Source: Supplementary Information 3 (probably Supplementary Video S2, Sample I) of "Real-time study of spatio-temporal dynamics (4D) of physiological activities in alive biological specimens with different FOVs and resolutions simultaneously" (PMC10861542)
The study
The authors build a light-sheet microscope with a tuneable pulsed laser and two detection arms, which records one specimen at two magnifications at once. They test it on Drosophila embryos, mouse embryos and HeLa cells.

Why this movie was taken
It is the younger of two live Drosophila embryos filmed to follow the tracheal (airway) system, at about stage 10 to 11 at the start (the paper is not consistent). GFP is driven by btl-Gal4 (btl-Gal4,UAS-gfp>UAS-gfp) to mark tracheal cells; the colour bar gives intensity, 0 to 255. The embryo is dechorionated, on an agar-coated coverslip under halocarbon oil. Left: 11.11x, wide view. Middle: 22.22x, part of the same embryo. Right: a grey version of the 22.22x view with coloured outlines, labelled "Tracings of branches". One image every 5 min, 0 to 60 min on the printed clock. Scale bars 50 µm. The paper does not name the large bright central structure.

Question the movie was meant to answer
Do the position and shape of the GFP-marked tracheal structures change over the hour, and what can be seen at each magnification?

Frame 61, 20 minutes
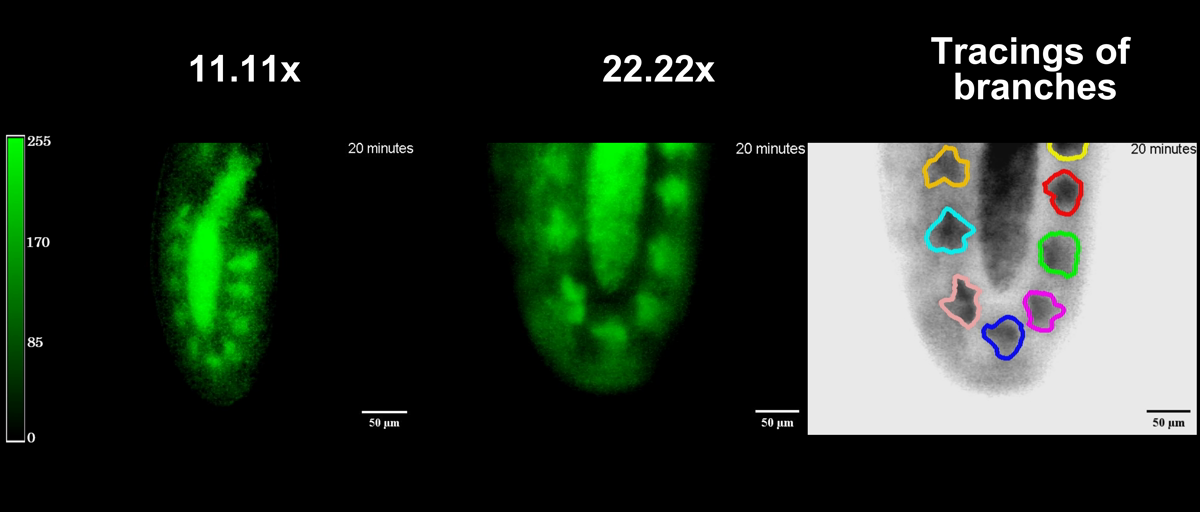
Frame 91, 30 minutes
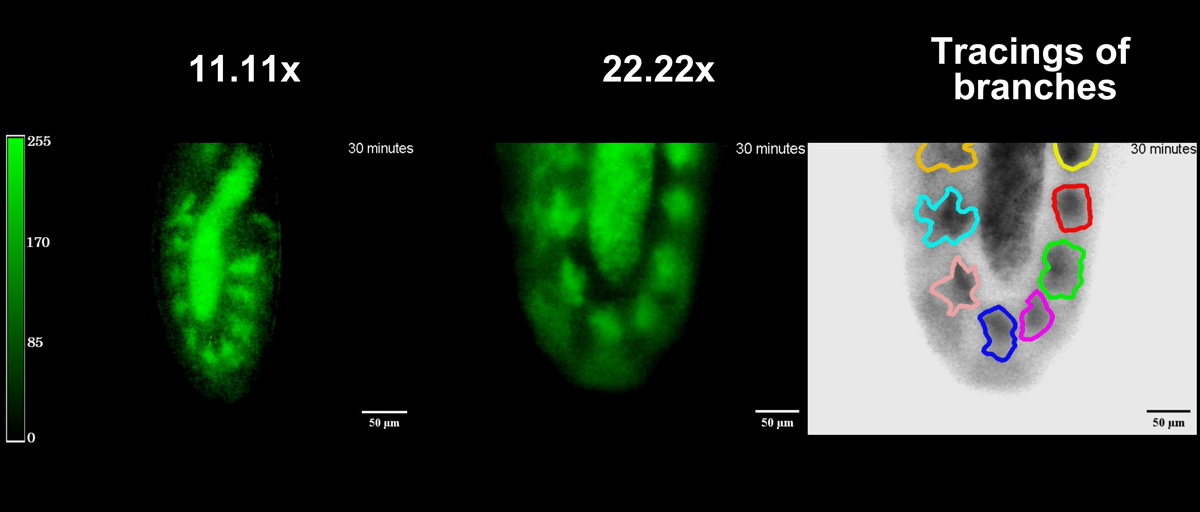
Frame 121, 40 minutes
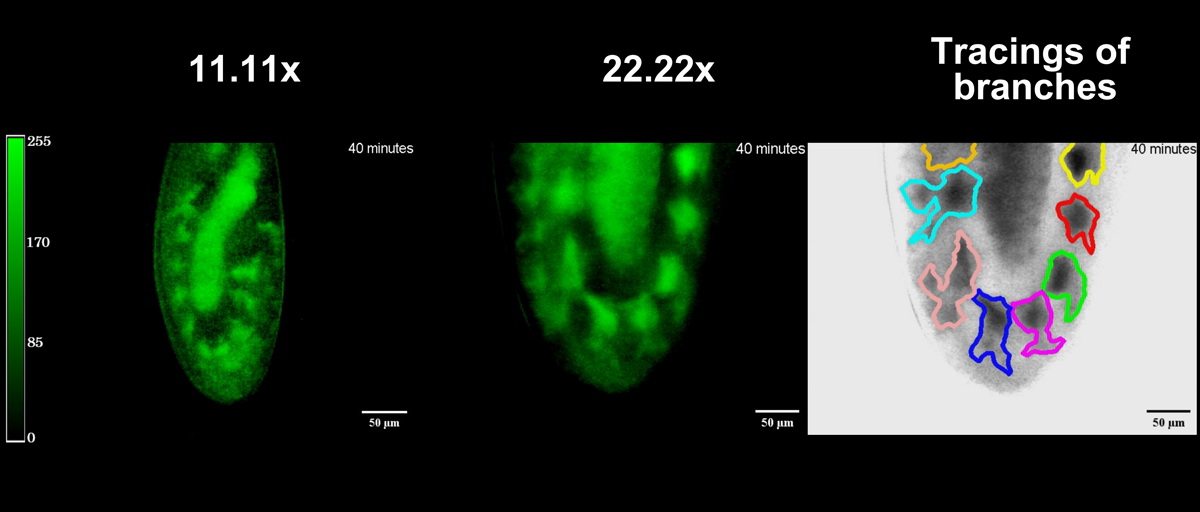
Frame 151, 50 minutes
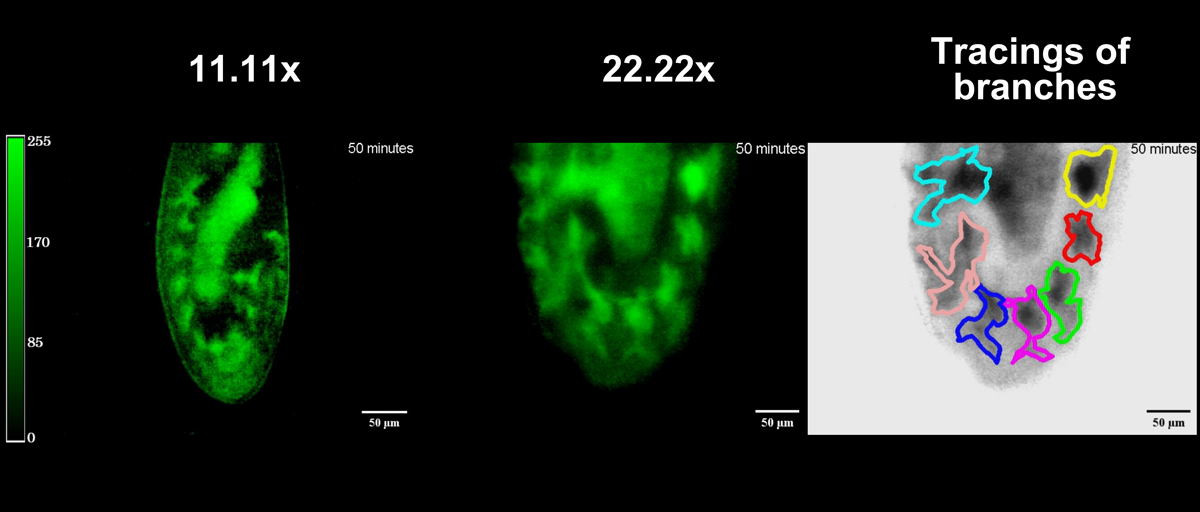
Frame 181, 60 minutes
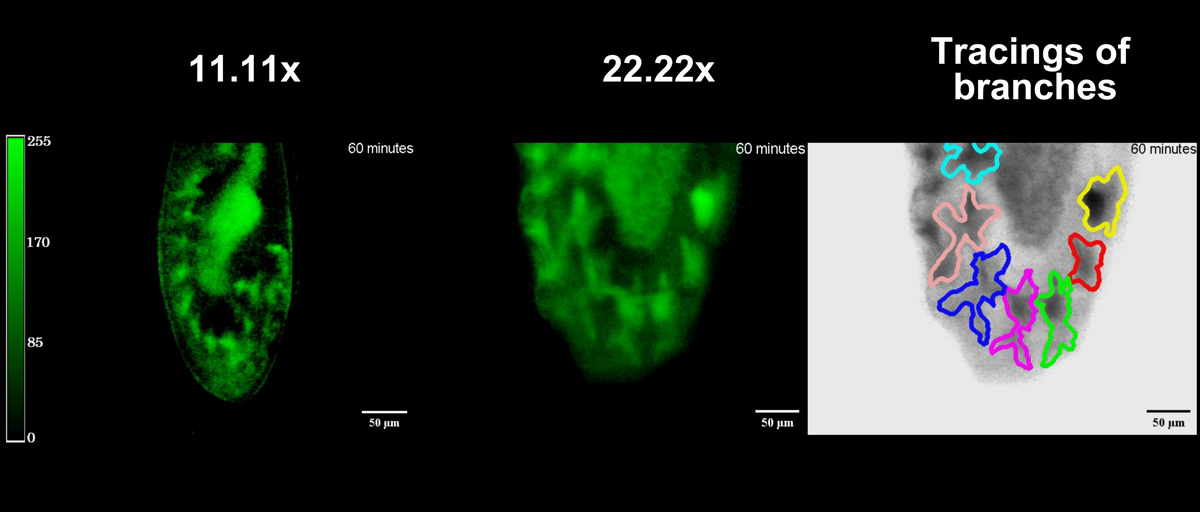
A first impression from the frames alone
Inter-cluster contact starts at the germ-band fold and recruits clusters as they arrive there. Frames: the thin GFP arc first appears between two tip clusters (faint at 40 min, clear at 45), reaches the next arriving cluster by 50 and persists to 60. The last two traced clusters of the advancing limb show no comparable bridge. Knowledge: dorsal-trunk cells meet those of neighbouring segments around stage 12, guided by Branchless. Inference: if the inner edge is dorsal, curvature crowds dorsal edges at the fold, so retraction could pass each pair of segments through a brief zone of short gaps, like a moving zipper. Contact order would then follow position at the fold. An anterior-to-posterior developmental order, or better focus at the tip, could give the same sequence.

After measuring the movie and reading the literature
Airway segments join near the tail-end bend
In one young fly embryo, three of the five scorable gaps between neighbouring airway clusters near the tail-end bend become bridged within the hour, but the order is not clear enough to tell whether the bend helps them join.

The cause proposed by the first reader cannot be tested here: there is no depth, no second embryo at this age, no block of retraction, and the movie stops before the last pairs reach the bend.

The fly's airway begins as ten separate clusters on each side, which later join into a trunk. The first reader saw clusters joining at the bend of the folded body axis and proposed that the bend acts like a zipper slider.

What is seen is a bridge. Of five gaps that could be scored in one embryo, three (5/6, 6/7, 7/8) carry a bright ridge by 50-60 min, and two (8/9, 9/10) do not; 4/5 is hidden. At 55 min the three bridges stand 30-60 grey levels above their flanks and the other two at most 10.

The order is much less clear. The movie has 13 separate images. I repeated the measurement by two methods with 60 shifted start points each. The gap 9/10, with no visible bridge, scores up to 21, so weak early values mean little. Above that level by both methods, 5/6 is firm from 45 min, and 6/7 and 7/8 from 50. The reported earlier onset of 6/7 is visible by eye but within this noise. At 35-40 min 7/8 scores above 6/7 in every trial, only just above noise, so I do not claim that it joined first. 7/8 also falls back to 19 at 60 min.

For a zipper: only gaps near the tip are bridged, and 7/8 tightens from 54 to 32 px as it approaches. Against: 6/7 lay at the bend with short spacing at 35-40 min without a measurable bridge, while 5/6, to one side, was firm before it. Plain metamere age predicts nearly the same sequence, because retraction brings clusters to the bend in that order.

Timing is also clouded by a step in brightness and sharpness between 30 and 35 min. Blur alone does not erase the 5/6 bridge; a depth shift was not testable.

The best reading is normal stage-12 trunk joining. Published embryos with the same driver show trunk cells contacting neighbours at stage 12, and the older sample has a continuous trunk. That the inner edge is dorsal is inference. Fig. 4 shows outlines 5-8 together late, but neither text nor Figs S4-I and S5-I times contact. What remains new is a one-embryo list of joined gaps.

A fair test would film full volumes past retraction and time 8/9 and 9/10 contact.

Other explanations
1) Fold-driven zipper, about 15%. For: 0 of 2 gaps away from the fold are bridged; the 7/8 core distance falls from 54 to 32 px as it nears the apex; contrast rises as spacing falls over all pairs (rho -0.65); the firm sequence 5/6 then 6/7 and 7/8 then none is one a zipper could give. Against: 6/7 lay at the apex at 35-40 min (8 and 1 degrees, 34-36 px) without a measurable bridge, and 5/6, at about 45 degrees, was firm before it; without 8/9 spacing has no relation to contrast (rho -0.09) and the angle trend reverses (+0.44, p 0.07). My first comparison, 8/9 at 60 min against 7/8 at 35 min, is withdrawn: the latter (22-28) is too near the noise level of 21. 2) Anterior-to-posterior maturation, about 45%. For: 5/6 first, 8/9 and 9/10 last. Against: 7/8 tends to score above 6/7 at 35-40; 4/5 unscored. 3) Plane or focus step sets the apparent onset, about 45%, and explains all the bridges, about 10%. For: jump at 35 min in 5/6 and 7/8. Against: blurring the 45-min image (sigma 3.5) leaves the 5/6 ridge at 10.1, above 6.5 at 30 min; 6/7 strengthens after 45 min without a rise in sharpness. A depth shift is untested. 4) Overlap in projection rather than contact, about 20%, untested. 5) Bridges on limb 8-10 missed out of plane, about 30%, untested. These are not exclusive.

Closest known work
Nearest: PMC5028017 (opened by keyword): dorsal-trunk cells, shown with btl-GAL4, migrate to contact neighbouring metameres at stage 12. Same event and driver; no order or fold in the passages read. Left as new: only a one-embryo list of which gaps are bridged by 60 min. PMC4304712 (opened by keyword): anterior and posterior trunk branches of each metamere fuse with neighbours; no contact order in the passages read. PMC5117212 (opened by keyword): fusion-cell filopodia filmed in dorsal branches; says trunk fusion relies mainly on guidance by FGF-producing cells (citing Wolf 2002, not opened). PMC13260368 (opened by keyword): later coupling of trunk and epidermis in dorsal closure. PMC10861542: source paper. Ten searches found no paper on contact order and the fold, but classic tracheal papers are largely outside this index.

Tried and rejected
My earlier reading that 7/8 joins before 6/7: 7/8 exceeds 6/7 in every trial at 35-40 min, but 9/10, with no visible bridge, scores up to 21 against 22-28 for 7/8, so I no longer claim it. Perpendicular-bisector peak: scores 36-53 for 8/9 from 35 min with no visible bridge, and automatic cores jumped. Outline gaps: 7/8 touch from 30 min and 6/7 from 35, but these are the authors' hand tracings. A separate ridge-filter bottleneck did show 7/8 jumping 5.1 to 10.7 at 35 min and 6/7 rising only at 55 (13.9), with 8/9 at most 3.4 from 35 min; 9/10 was not scored there. Pair 4/5: hidden. 11.11x view: too coarse, sharpness drifts 0.10 to 0.25. First panel-offset search missed the shift; corrected to 391 px, r = -0.80.

